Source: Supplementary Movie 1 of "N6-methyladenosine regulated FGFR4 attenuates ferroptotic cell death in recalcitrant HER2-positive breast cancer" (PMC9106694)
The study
The authors work on HER2-positive breast cancer that no longer responds to anti-HER2 drugs such as trastuzumab, and test what the receptor tyrosine kinase FGFR4 does in these cells, using gene repression and roblitinib, a selective small-molecule FGFR4 inhibitor.

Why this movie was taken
To record cell morphology over time under the inhibitor. The cells are rSKBR3, a human SKBR3 line made trastuzumab-resistant by three months of exposure to the drug. Three panels side by side, labelled left to right: DMSO (vehicle control), Roblitinib, and Roblitinib+Fer-1 (ferrostatin-1, an inhibitor of ferroptosis, an iron-dependent oxidative form of cell death). Greyscale transmitted-light images that look like phase contrast; no fluorescent marker. The printed clock runs from 24 h to 60 h, presumably counted from the start of treatment (not stated). The frame interval and the drug doses for this movie are not stated. Scale bar 50 µm in each panel.

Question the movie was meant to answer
Does the appearance of the cells change over time in each of the three conditions, and if so when and how?

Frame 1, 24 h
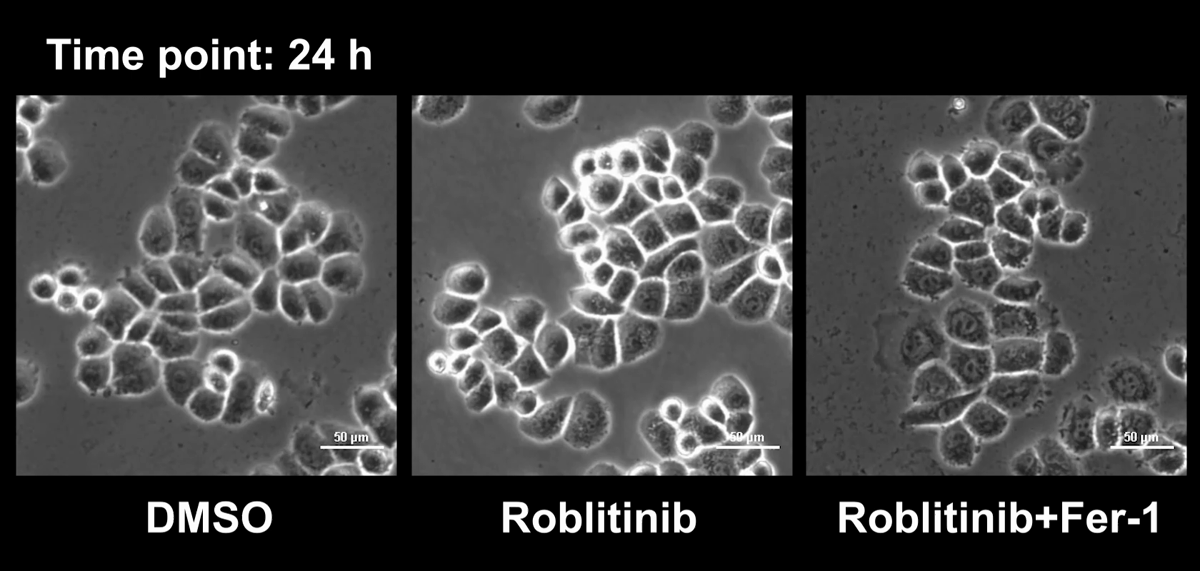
These rSKBR3 cells are HER2-driven breast cancer cells that have adapted to grow despite trastuzumab. FGFR4, activated by FGF ligands, can feed the MAPK and PI3K-AKT pathways and so may sustain survival when HER2 is blocked; roblitinib shuts off its kinase. The experiment asks whether losing that signal exposes the cells to ferroptosis. In cells generally, GPX4 uses glutathione, made from imported cystine, to detoxify lipid peroxides; if this fails, iron-driven peroxidation damages the plasma membrane, and cells typically swell and rupture. Ferrostatin-1 traps lipid radicals, so rescue by it would point to this route.

At 24 h the cells in all three conditions still hold together as adherent epithelial islands. Roblitinib-treated cells are spread and polygonal, pressed along shared borders, with nuclei and nucleoli discernible in many and granular cytoplasm, so most membranes appear intact. I see no widespread ballooning or collapse. Small, rounded, phase-bright cells sit in or beside the islands in DMSO and roblitinib; they could be mitotic, loosely attached or dying, and one frame cannot tell. Cells with ferrostatin-1 look somewhat flatter with rougher edges, possibly just field-to-field variation. If the clock counts from dosing, a day of FGFR4 inhibition has not yet produced overt mass death, though peroxidation could already be building unseen.

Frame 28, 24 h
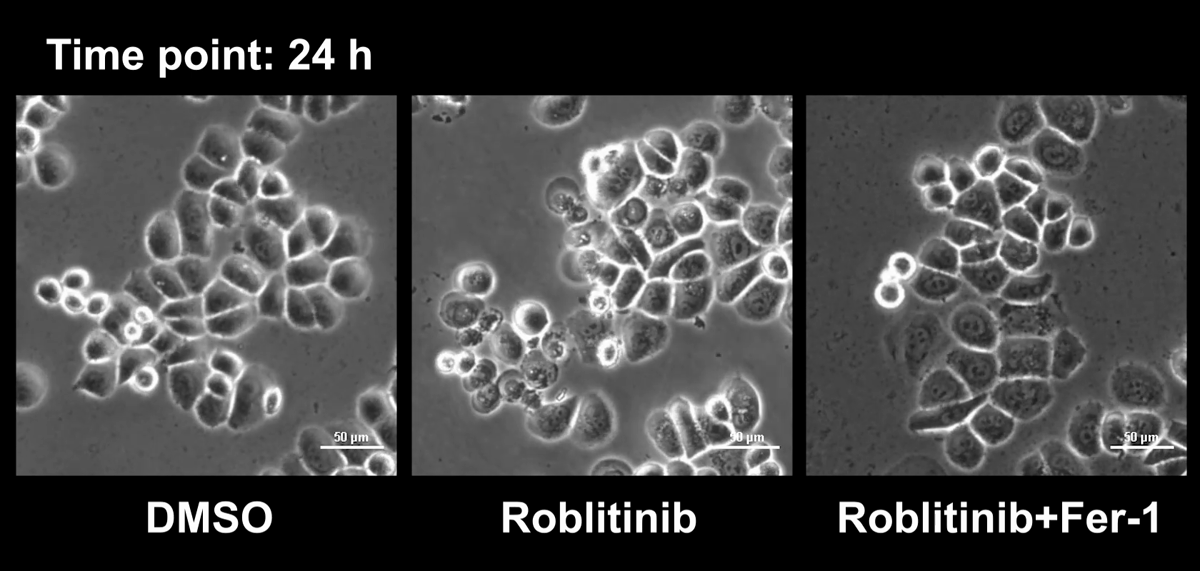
Roblitinib-treated rSKBR3 cells have begun to die, mostly in clusters. A cell on the edge of the larger island goes first; if each printed label lasts 12 h, frames are about 8 min apart and this is a little over an hour into the movie. Within the next half hour its neighbours and several cells in the smaller island lose their bright outlines and round up; some balloon into pale, thin-rimmed spheres around a shrunken, granular core. In other cells ferroptosis opens pores only nanometres wide that let osmotic swelling burst the cell (PMC8167089), so the loss of contrast probably means that water is entering and diluting the cytoplasm. A few small bright remnants could be apoptotic.

Many neighbours deeper in the larger island stay polygonal. At its top, a large rounded cell and its neighbour do the opposite of dying: their shared border disappears and one outline encloses what look like two nuclei, probably a fusion, though close flattening together is possible. In other cells ferroptosis can pass between touching neighbours (PMC11947162), but local differences in susceptibility would also give clusters.

Cells given ferrostatin-1 as well keep their borders and nuclei, so lipid radicals probably drive the death. The bright spheres newly beside them may have drifted in. DMSO islands hold, with a few cells newly rounded, possibly dividing.

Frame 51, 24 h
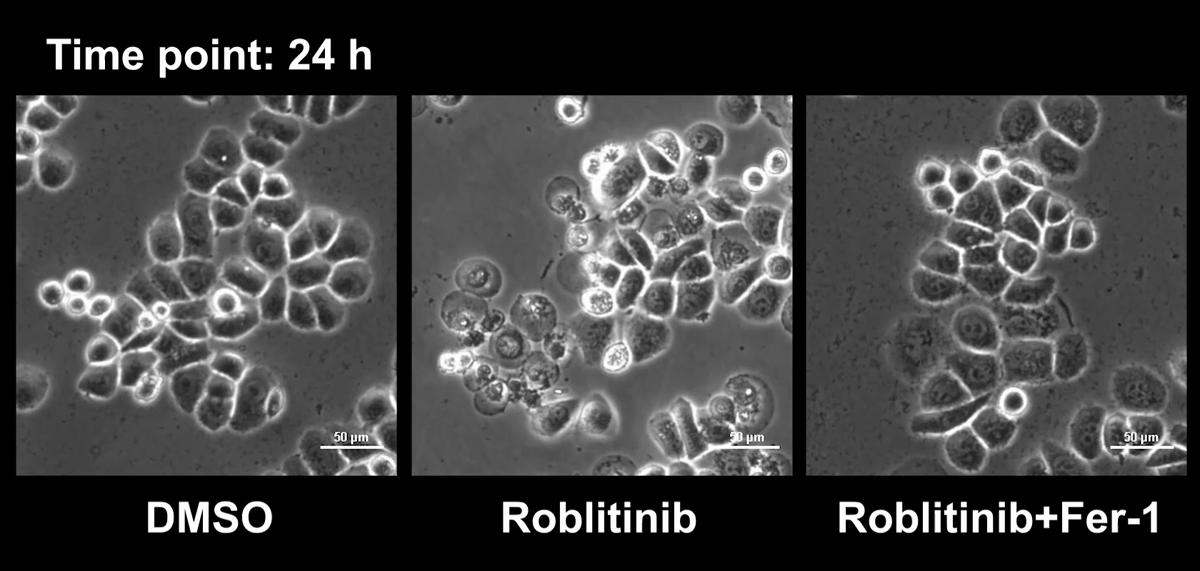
Death under roblitinib now takes most of the smaller rSKBR3 island and reaches into the larger one. Cells that were still rounded and phase-bright in the smaller island lose that brightness at different moments and become broad, pale spheres around granular remnants, as if each membrane fails once its own lipid damage passes a limit. A cell in a separate group nearby balloons too, so contact with the first cluster is not needed. Several cells inside the larger island turn granular and lose their outlines, including a large one far from the first deaths, while others stay polygonal.

With ferrostatin-1, the island stays intact, including a very thin, spread cell, strengthening the link to lipid peroxidation. The bright pair beside it disappears, confirming that those were drifting cells; one resident cell rounds up late, perhaps for mitosis.

In DMSO, one rounded cell blebs vigorously, then draws back into a smooth, compact body with small beads still attached. Since the body persists, this is not complete fragmentation; cytokinesis or a partial breakdown are both possible. Another cell rounds within the island, probably to divide. The clock still reads 24 h.

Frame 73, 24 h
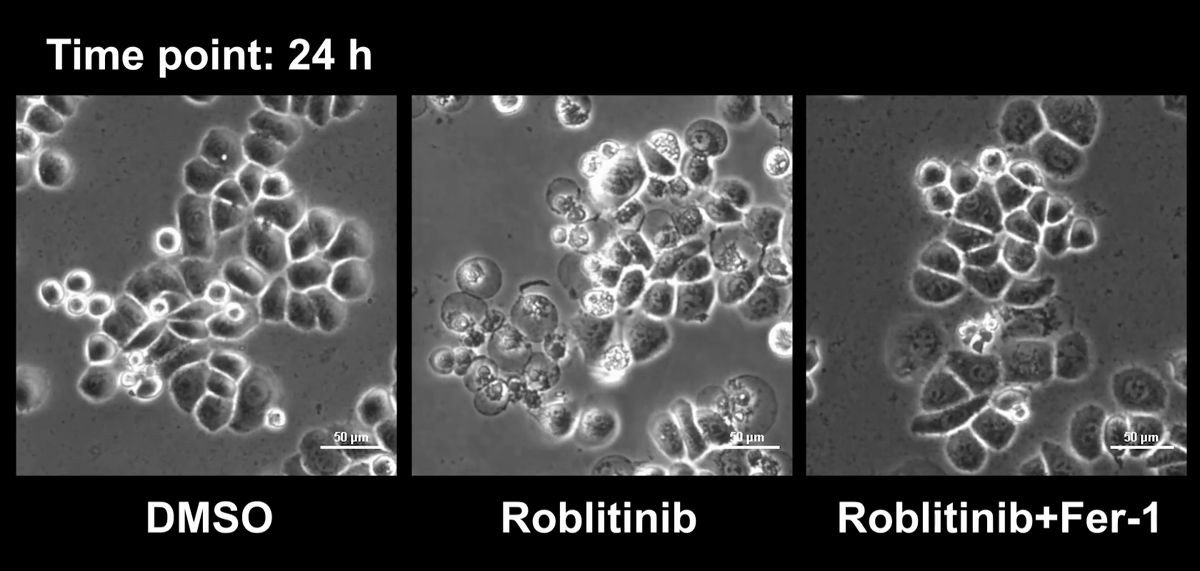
Ferrostatin-1-treated rSKBR3 cells bleb violently after rounding up, but nothing here looks like the ballooning seen under roblitinib alone. The cell already rounded starts to bleb about an hour and a half after it rounded, then draws in to compact bodies. A second cell abruptly pulls in from its neighbours, stays smooth and round for just over an hour, then blebs too. A round phase of fixed length followed by blebbing fits mitosis, since blebs form during cytokinesis as well as apoptosis (PMC6391022); daughters are not yet clear for either, so death remains possible. Adjacent cells stay intact, with no spreading cluster.

Under roblitinib alone, the last phase-bright cells of the smaller island fade into pale, granular bodies. A cell at the far side of the larger island also collapses, while its polygonal core persists, so susceptibility remains uneven.

In DMSO, a rounded cell shows a dark bar across its middle, probably aligned chromosomes, then cleaves, blebs and settles into two compact bright bodies: a division. Lower in the island another cell rounds and starts blebbing, and one newly rounds at the island edge.

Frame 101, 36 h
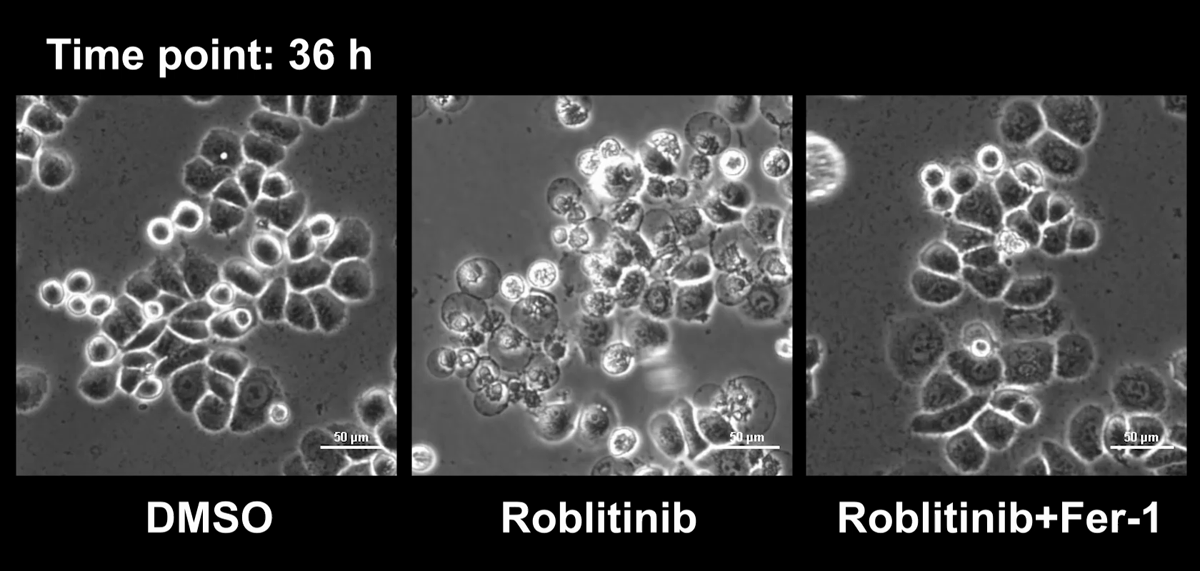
Roblitinib-treated rSKBR3 cells now die inside the polygonal core that had held out. Several core and lower-edge cells lose their bright borders and become granular, and one bright granular cell dims, as expected if membranes are failing or cells are detaching from neighbours. The smaller island's ballooned cells barely change: they are spent ghosts still stuck to the dish. Loose, granular bright cells drift through and two lodge against them, so these are arrivals, not recoveries.

DMSO cells keep cycling. The two daughters remain a compact, smooth pair, and the blebbing cell low in the island resolves into small bordered cells. Beside the island, the cell that rounded earlier gains a bright partner late: the spread cell next to it rounds up within one or two frames, so these are two neighbours rounding, not two daughters. Another spread cell nearby rounds at the same time.

With ferrostatin-1, both blebbing cells come through alive. The first becomes two adjoining cells with borders, as daughters re-attaching would. The second leaves one flattened daughter and one small, round, bright-rimmed partner lodged against it. A bright granular clump appears in the upper island late, perhaps an isolated death, but neighbours hold. The clock now reads 36 h.

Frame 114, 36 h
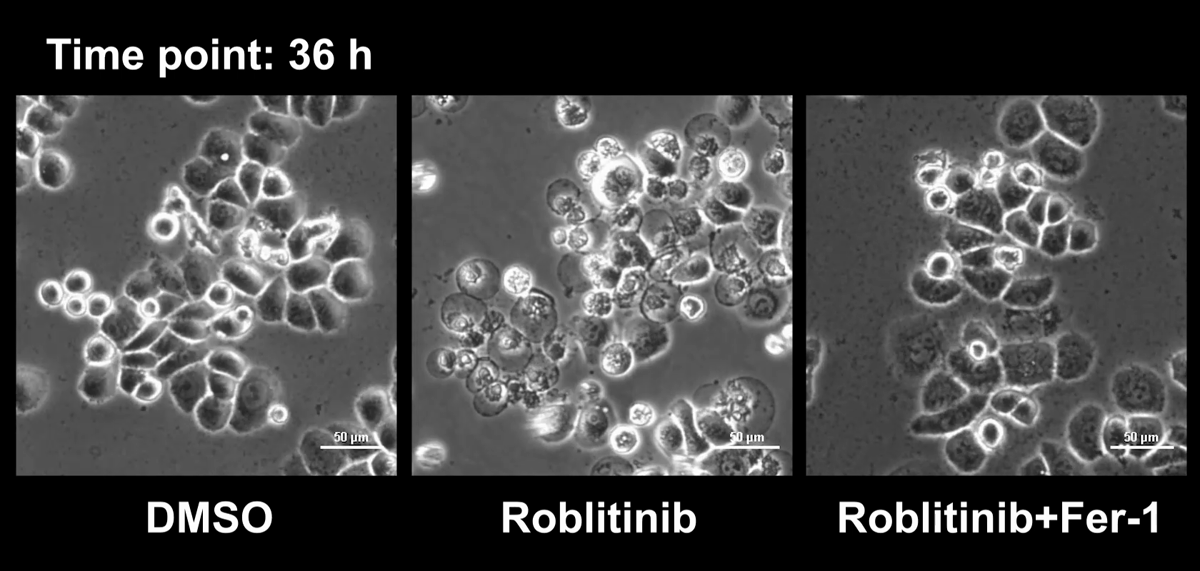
Under roblitinib, ferroptosis-like death continues to erode the polygonal core. Early in the interval, a bordered cell at its lower edge becomes a pale sphere around granular contents, as expected after membrane failure and swelling. Its neighbour gives way to a small, bright round body, either the shrunken cell or an arrival. Older ghosts barely change, and one of the bright cells lodged against them leaves, supporting its loose state.

DMSO cells look busy dividing. A cell that rounded at the end of the last interval elongates after about an hour, then throws out jagged, bright blebs that separate into two clumps. The newly rounded partner beside the island becomes two-lobed before it blebs, as a cleaving cell would. A third bright cell at the island's far edge turns lumpy as well. The elongation and the two lobes favour cytokinesis over apoptotic fragmentation, although the final daughters are not yet visible. Surrounding cells remain polygonal.

With ferrostatin-1, a long-rounded cell at the upper edge turns lumpy and then becomes two stacked bodies, and a small bright cell at the corner starts to bleb, while the bordered island holds. Two other cells round up, perhaps for mitosis. The adjoining pair keeps clear borders, supporting the division reading.

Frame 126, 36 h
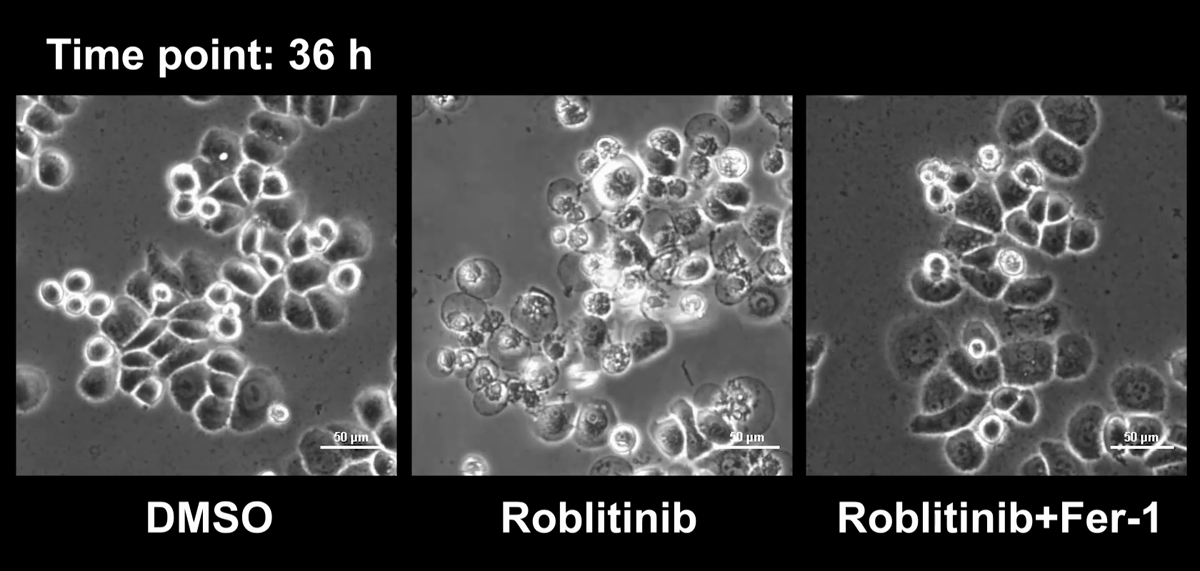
DMSO cells complete the divisions that the blebbing announced. The jagged cells draw in their protrusions within about an hour and become groups of compact, smooth, bright-rimmed cells; the two-lobed one beside the island leaves two compact bodies, while its older round companion stays a single large sphere. Division explains these best, since cortical blebbing accompanies cytokinesis in other cells too (PMC6391022). Lower in the island, a spread cell that carries a small round daughter rounds up beneath it, so the adjoining bright bodies there are a rounded cell and its passenger rather than new sisters.

With ferrostatin-1, the lumpy cells at the upper edge also become more compact, and the granular clump lower in that island rounds into a granular ball whose fate is open. The two newly rounded cells stay smooth. The bordered island holds.

Under roblitinib, the ghosts do not re-form borders, consistent with irreversible membrane failure. Loose granular cells leave or sweep past, and I see no clear new ballooning; passing cells partly hide the core at the end.

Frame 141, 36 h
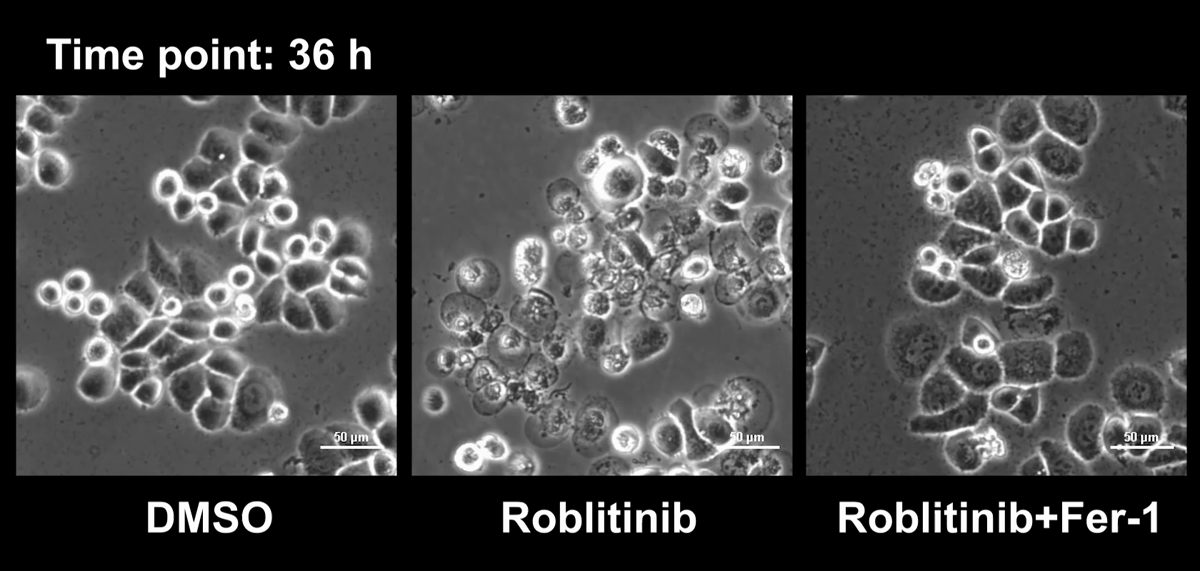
Under roblitinib, ferroptosis-like death claims two more adherent rSKBR3 cells, neighbours bordering the smaller, already dead island. One turns granular and swells inside a pale rim; the cell beside it then loses its bright border and spreads into a similar ghost. This order fits either damage passing between neighbours or two cells reaching their peroxidation limit at slightly different times. Older ghosts stay unchanged, and the bright granular bodies that appear nearby are drifting cells.

DMSO cells give an especially clear division: a rounded cell at the island edge blebs, cleaves and flattens into two adjoining daughters. With ferrostatin-1, a rounded upper cell likewise becomes two bordered cells, and a blebbing one lower down resolves into two compact bodies. A third, at the lower edge of the island, stretches into a dumbbell before it blebs, the shape of a cleaving cell, and is still lumpy at the end. Cells kept alive by ferrostatin-1 evidently still divide despite FGFR4 inhibition, so here the drug's main visible effect seems to be lethal membrane damage rather than complete cell-cycle arrest.

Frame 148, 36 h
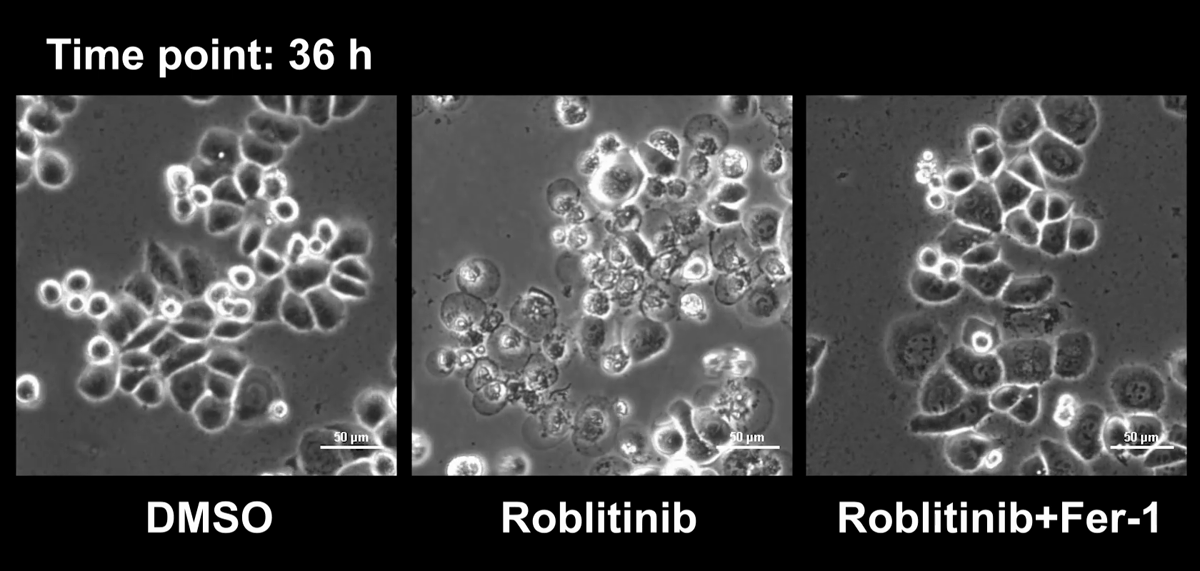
Roblitinib-treated cells still fail suddenly, even after they have come loose. A granular, phase-bright cell lodged beside the surviving lower group loses its halo within about three frames, roughly 25 min, and becomes a faint, pale disc around a small granular remnant, while the cell next to it keeps its border. The pale disc stays in place, so the cell probably swelled and leaked rather than washing away. The elongated granular body lodged against the ghosts pivots on its attachment and then leaves, confirming it was a loosely held dead cell or clump. The ghosts themselves stay unchanged.

With ferrostatin-1 the bordered island holds. The cell that had stretched into a dumbbell at the lower edge draws in its blebs to a compact, bright-rimmed body beside a flattened cell, so it has not fallen apart. At the upper edge, however, a lumpy cell breaks into tiny bright beads, which could be apoptosis or another bout of blebbing. The granular clump dims and disappears without disturbing the cells around it; a newly seen bright body may have drifted in.

DMSO islands persist, and a rounded cell gives way to adjoining bright bodies, probably daughters.

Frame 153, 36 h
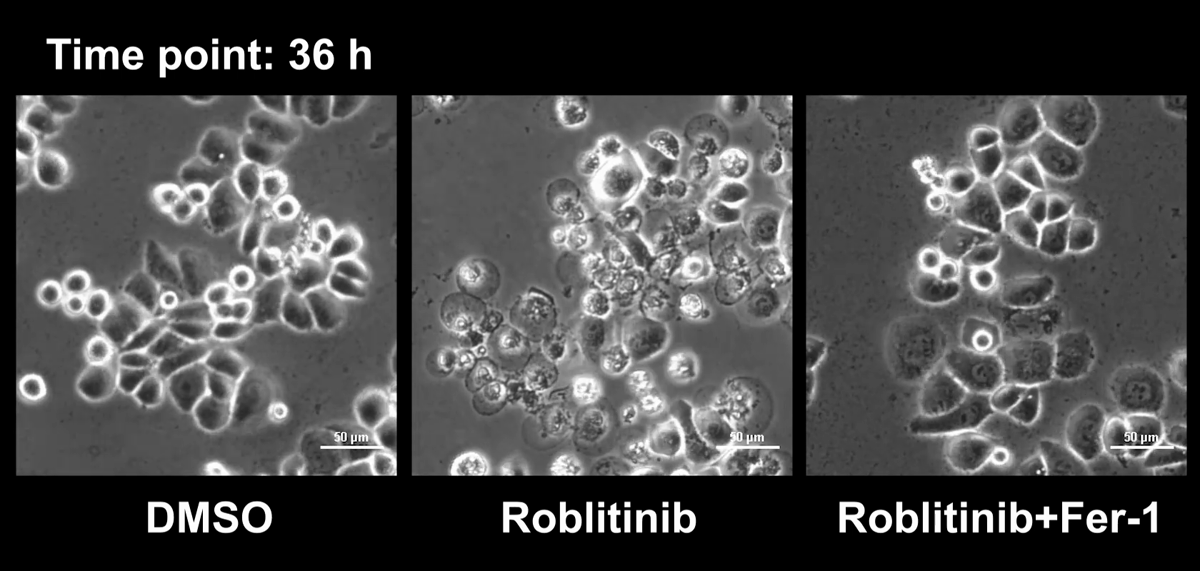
Killing by roblitinib pauses over this interval, probably because the susceptible rSKBR3 cells here have mostly already died. No adherent cell clearly balloons, the ghosts keep their pale rims and granular contents, and the few bordered cells among them persist. One survivor in the lower group changes shape and regains a rounded outline, so it probably still has an intact membrane and working cortex. The granular bodies now in the gap between islands drift in and partly settle; they are detached dead cells, not fresh deaths.

With ferrostatin-1, a polygonal cell in the middle of the island retracts from its borders over a few frames and rounds up beside the compact pair, perhaps entering mitosis; its half-retracted stage shows it is a resident. The beads at the upper edge stay fragmented, fitting apoptosis, and the bright body near the lower edge leaves, confirming that it had drifted in.

In DMSO, lumpy cells resolve into smooth, compact bodies, probably daughters. Small bright fragments lodge among cells nearby, from either an isolated death or passing debris; the neighbours stay intact.

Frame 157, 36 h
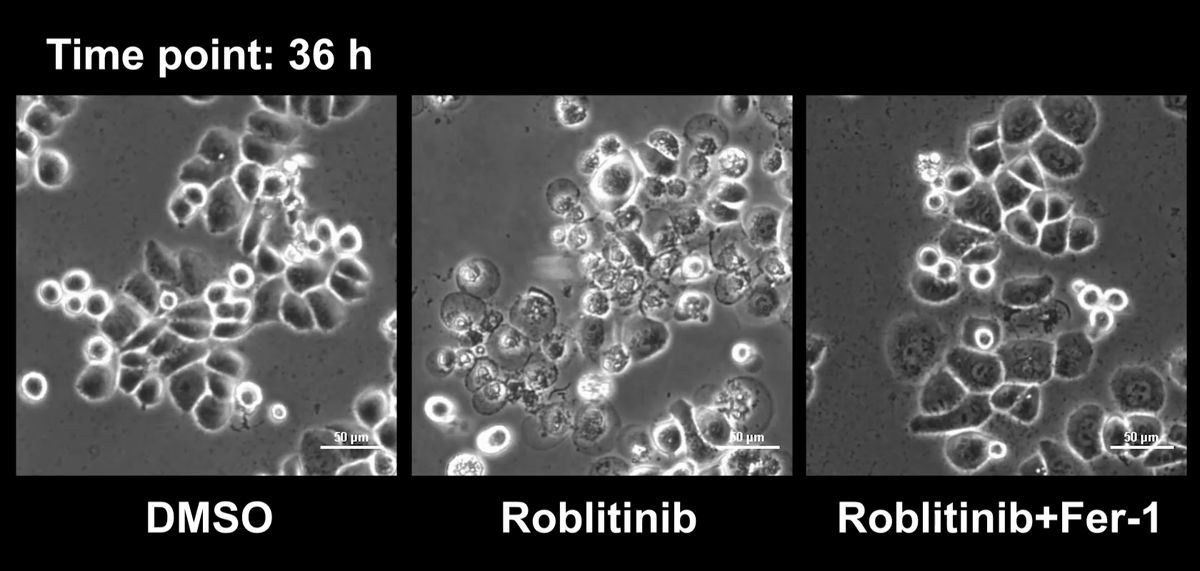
Roblitinib-treated rSKBR3 cells remain in the lull. I see no new ballooning, the ghosts keep their pale rims, and the few bordered survivors hold their shape, which suggests that these cells resist lipid damage better or have not yet reached its limit. Loose bodies keep sweeping past. Some are granular and probably dead, while others have smooth, bright rims and may be detached cells with intact membranes, so loss of adhesion alone need not mean rupture.

In DMSO, the large, flat cell at the lower edge rounds up within a single frame, about 8 min, leaving dark retraction fibres on the dish where it had been spread; releasing adhesions this fast is typical of entry into mitosis. Compact rounded cells at the upper island's edge lose their bright halos and flatten into bordered cells, as expected of daughters re-attaching after division. Nearby, rounded cells give way to shifting strings of bright beads, either blebbing at division, a local death or trapped debris.

With ferrostatin-1, the island stays intact. A bright cluster beside it arrives abruptly from elsewhere. The cell that rounded beside the compact pair shows no daughters yet, so mitosis remains unconfirmed.

